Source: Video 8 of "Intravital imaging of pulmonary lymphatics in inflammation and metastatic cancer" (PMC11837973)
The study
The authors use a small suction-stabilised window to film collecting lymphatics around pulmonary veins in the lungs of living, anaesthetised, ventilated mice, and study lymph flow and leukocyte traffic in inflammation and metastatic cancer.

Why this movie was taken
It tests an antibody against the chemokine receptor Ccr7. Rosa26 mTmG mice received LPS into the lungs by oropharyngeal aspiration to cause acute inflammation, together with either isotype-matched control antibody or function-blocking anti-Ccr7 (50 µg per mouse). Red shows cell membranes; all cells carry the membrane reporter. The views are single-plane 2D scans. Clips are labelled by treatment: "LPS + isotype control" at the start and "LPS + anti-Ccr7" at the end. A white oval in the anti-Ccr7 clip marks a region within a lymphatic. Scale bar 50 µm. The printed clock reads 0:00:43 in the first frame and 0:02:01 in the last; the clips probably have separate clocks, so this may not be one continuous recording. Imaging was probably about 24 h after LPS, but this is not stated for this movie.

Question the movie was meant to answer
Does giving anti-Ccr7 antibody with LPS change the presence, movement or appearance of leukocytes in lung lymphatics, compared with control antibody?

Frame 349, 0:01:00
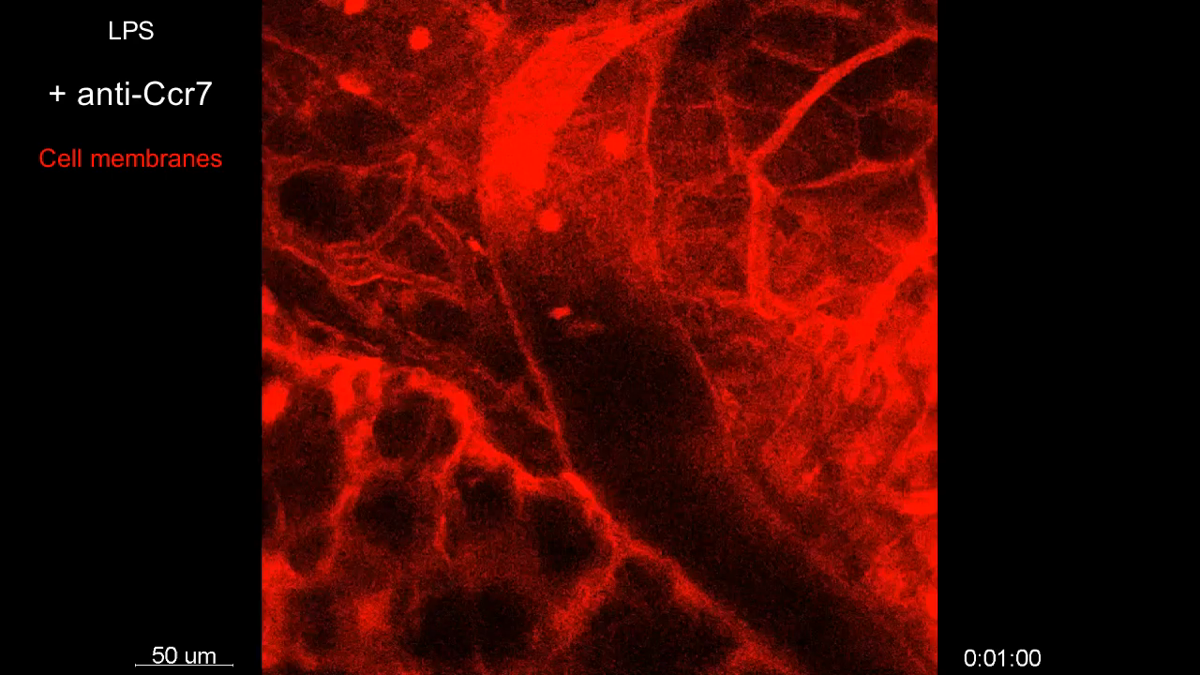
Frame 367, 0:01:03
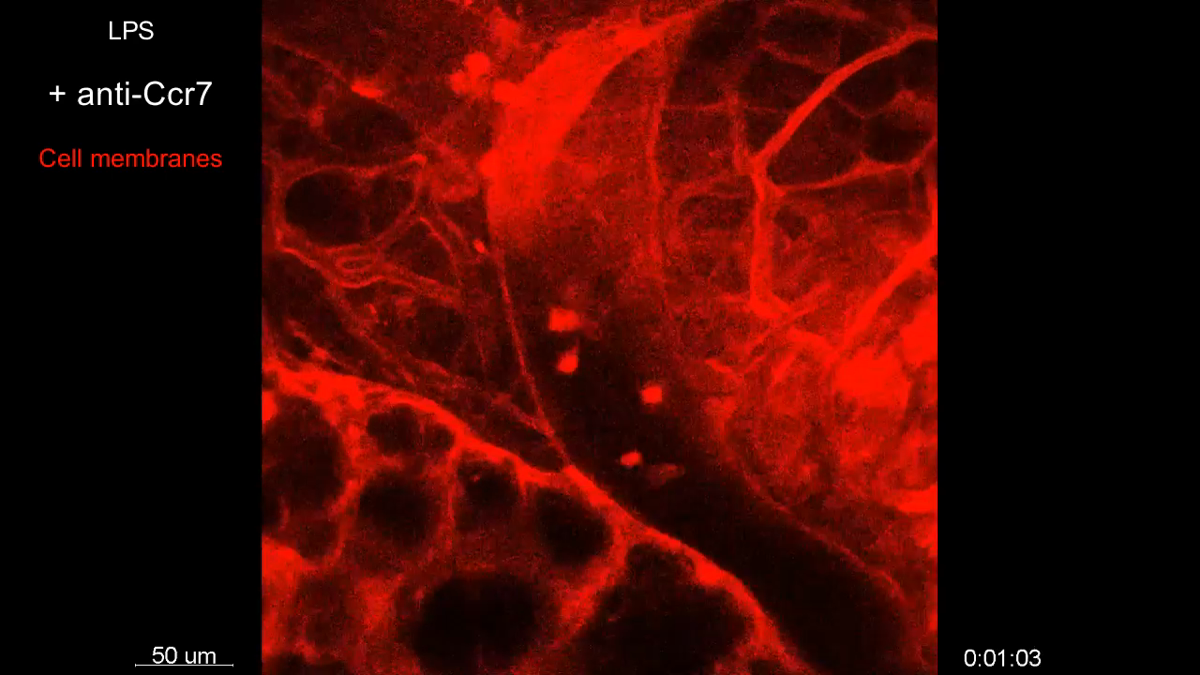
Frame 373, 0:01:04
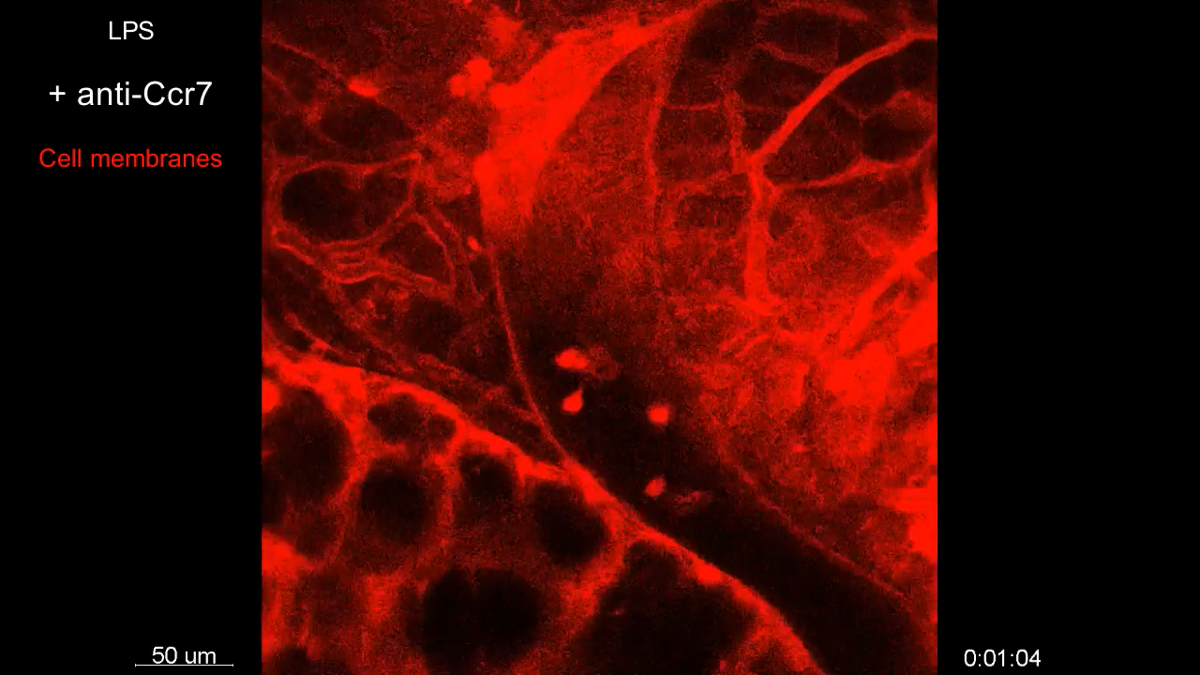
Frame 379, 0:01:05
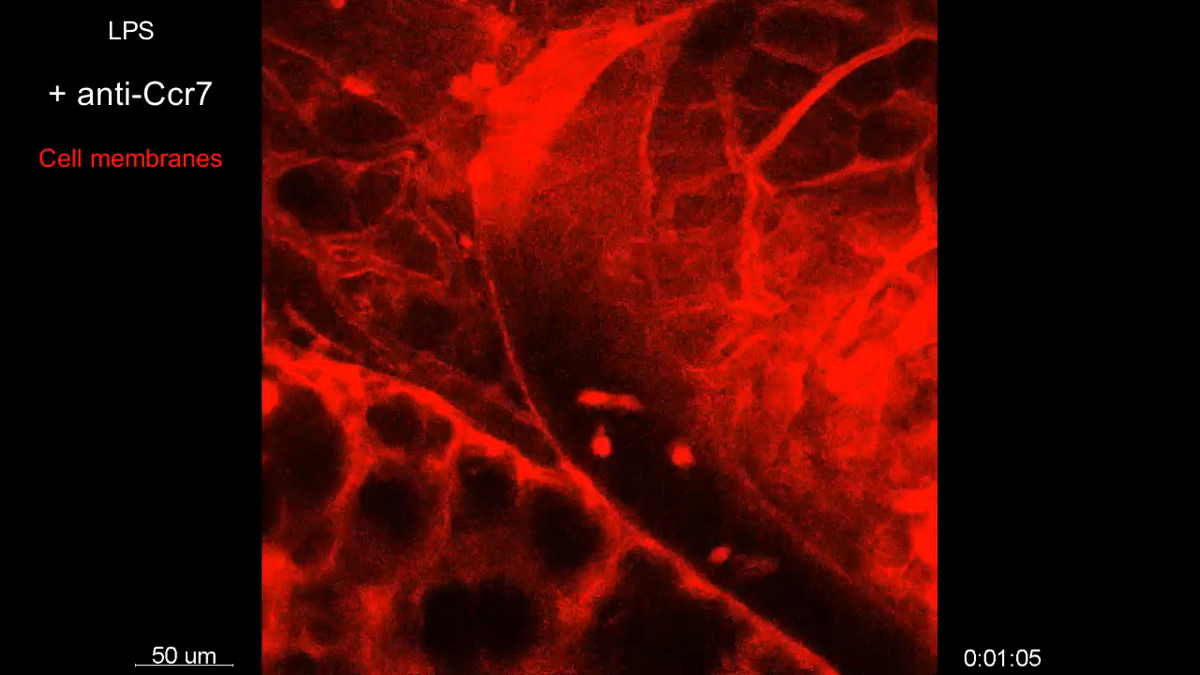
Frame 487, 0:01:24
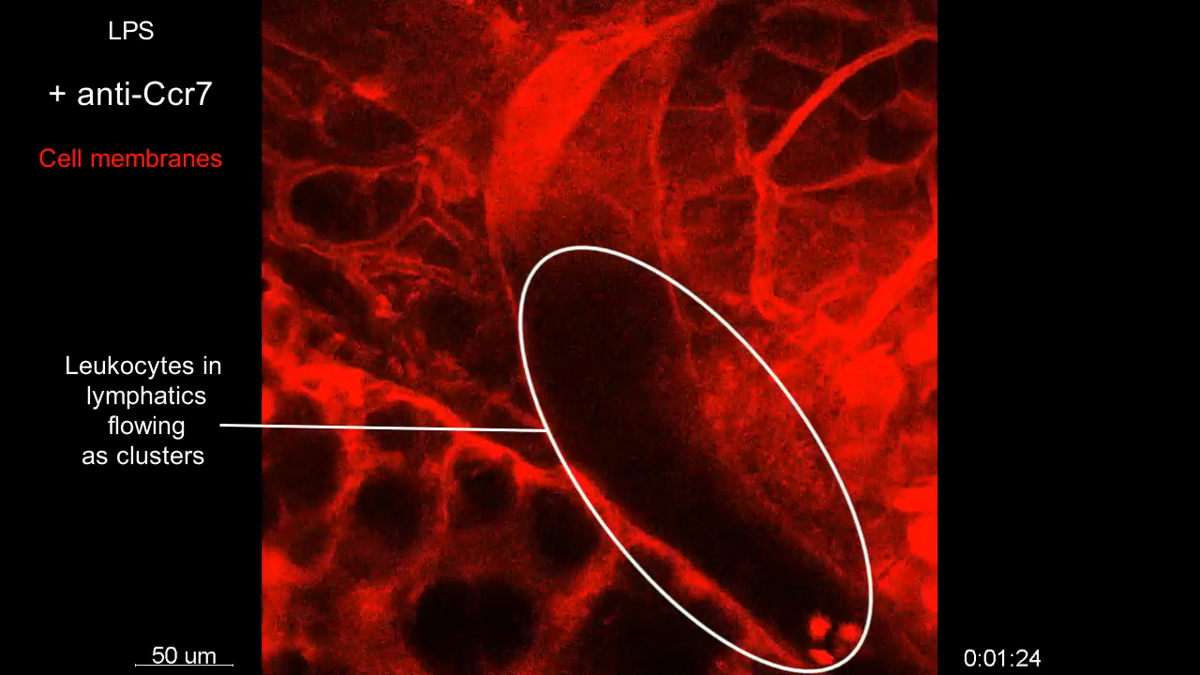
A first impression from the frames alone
Groups of round cells appear upstream, beside the bright mass, before close groups emerge in the lymphatic. The frames show a group of about four round bright cells, about 10 µm each, beyond the bright mass at about 0:01:02 (frame 361). It lies against the mass at 0:01:03-0:01:05 (frames 367-381). A compact group of four or five then emerges in the lumen at 0:01:16 (frame 441). The sequence repeats: several round cells are in the same place at 0:01:36-0:01:40 (frames 561-581), and ten or more fill the lumen at 0:01:44 (frame 601). The cells come and go while nearby tissue stays put, so they are mobile. My inference is that the lymphatic, or a tributary, continues past or under the mass, and that cells are already grouped before entering the visible segment. Clustering would then arise upstream (at entry, at a holding site or by adhesion) and not only from narrowing lymph flow. The notes treated this only as lumen probably continuing past the mass. Cell identity between the two sites is not tracked.

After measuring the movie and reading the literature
White cells bunch before passing a bright lymphatic fold
In one mouse lung lymph vessel filmed after LPS and a Ccr7-blocking antibody, white blood cells came from an earlier stretch of what is probably the same vessel and passed behind a bright fold, and in one of three waves they were already touching before they passed and came out as a cluster.

Three results went against a strong reading and come first. Upstream counts do not significantly predict luminal counts (p=0.82 and 0.13). A first test for cells crossing inside the bright mass was negative, though it also missed blobs visible by eye. And touching cells upstream were common in only one of three waves. No cell could be tracked through the mass, and no z-stack or lymphatic reporter exists.

The observation itself stands. In the anti-Ccr7 clip, round cells enter at upper left, move toward the mass and slow at its edge. They are probably inside an earlier stretch of the lymphatic, not in tissue beside it. In wave 1, three or four touch at the edge from about frame 361 and remain about ten seconds, at 1-4 um/s, while a cell in the open lumen moves at about 22 um/s. At frame 437 a compact cluster of about five emerges on the far side, after a luminal cell reached about 78 um/s. Of 41 upstream components in this wave, 22 were large enough to be joined cells, holding 82% of cell area.

Wave 2 differs: 4 of 35 components were joined upstream (28% of area) and 6 of 27 in the early lumen (59%), so some joining may occur at or after the mass. In wave 3, none of 16 luminal components was joined.

A better crossing test supports continuity. The mass interior is brighter in wave than in quiet frames (p=0.0002; 0.009 by circular shift), while control tissue is not. The effect is modest: 10 of 33 wave frames stand out, the windows were chosen after viewing, and injected test blobs were often missed. With the order of the waves and the shared quiet period, a connection is likely (0.85).

The mass resembles a valve fold in Video 7 wild-type, and cells pass a valve in Video 4. Leaflet movement was not seen here, so valve identity is inferred (0.6). Slow flow alone could crowd cells; adhesion and any antibody effect on the stall are untested. Joined cells also occur after LPS without antibody, and the isotype clip shows mostly single cells but no comparable upstream view.

The paper reports and counts the clusters and suggests intralymphatic agglutination. Grouping upstream in capillaries is known in skin. What remains new is narrow: one wave, in one vessel, touching upstream of a probable valve and released as a cluster. It fits the authors' idea and does not show a separate holding mechanism.

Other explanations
(1) Unconnected vein, capillary or interstitium: 0.08. Against: travel to the fold, wave order, a check signal. For: no tracer and no cell tracked through. (2) A tributary joins under the fold, adding cells: 0.2, compatible with a connection. For: a luminal cell at frame 349 (x about 346) had no seen upstream source. (3) Flow crowding without adhesion: 0.35. For: group parked in slow flow and left as flow rose; waves 2 and 3 were looser. Against: wave 1 cluster stayed compact over frames 437-445. (4) Fc-receptor agglutination in lymph, the authors' proposal: 0.55, compatible with grouping before this field; not tested here. (5) Joining at or after the fold: 0.3 for wave 2. For: joined share rises from 28% upstream to 59% in the early lumen. Against for wave 1: already 82% upstream. (6) An active antibody-specific holding site: 0.1; one episode, no isotype upstream view. (7) Duplicate frames, drift or display artefact: below 0.02 for the cells themselves.

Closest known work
Nearest is the source, PMC11837973 (opened): same clusters in lymph flow and a proposed intralymphatic agglutination; left as new is only that in one wave of one clip the cells touch upstream of a fold and stall beside it. PMC11430110 (opened, passages): preprint, same clusters, no mechanism in the passages read. PMC6440485 (opened, passages): DCs and T cells arrest or cluster in ear-skin lymphatic capillaries before passive transport; same upstream grouping, different tissue, hour-long imaging, no antibody. PMC8161367 (opened, passages): review of the same crawl-arrest-detach sequence. PMC11141778 (opened, passages): model of cell transit and complex flow near lymphatic valves; no clusters in the passages read. PMC5347029 (abstract only): neutrophils crawl along cremaster lymphatics.

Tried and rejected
Two count correlations, neither significant. A check gave no output and was rerun as 24. First crossing test negative and insensitive, replaced by a check, which is positive but post hoc and limited in sensitivity. Automatic isotype joined-cell count invalid, replaced by a look at 39 sampled scans. Nearest-neighbour distances include false peaks and were cut off, so not used. My earlier wording that cells are in general already grouped upstream is withdrawn: the joined-component count supports it in wave 1 only. Six searches were not needed beyond the five made, which found no report of cluster release at a lung lymphatic valve.

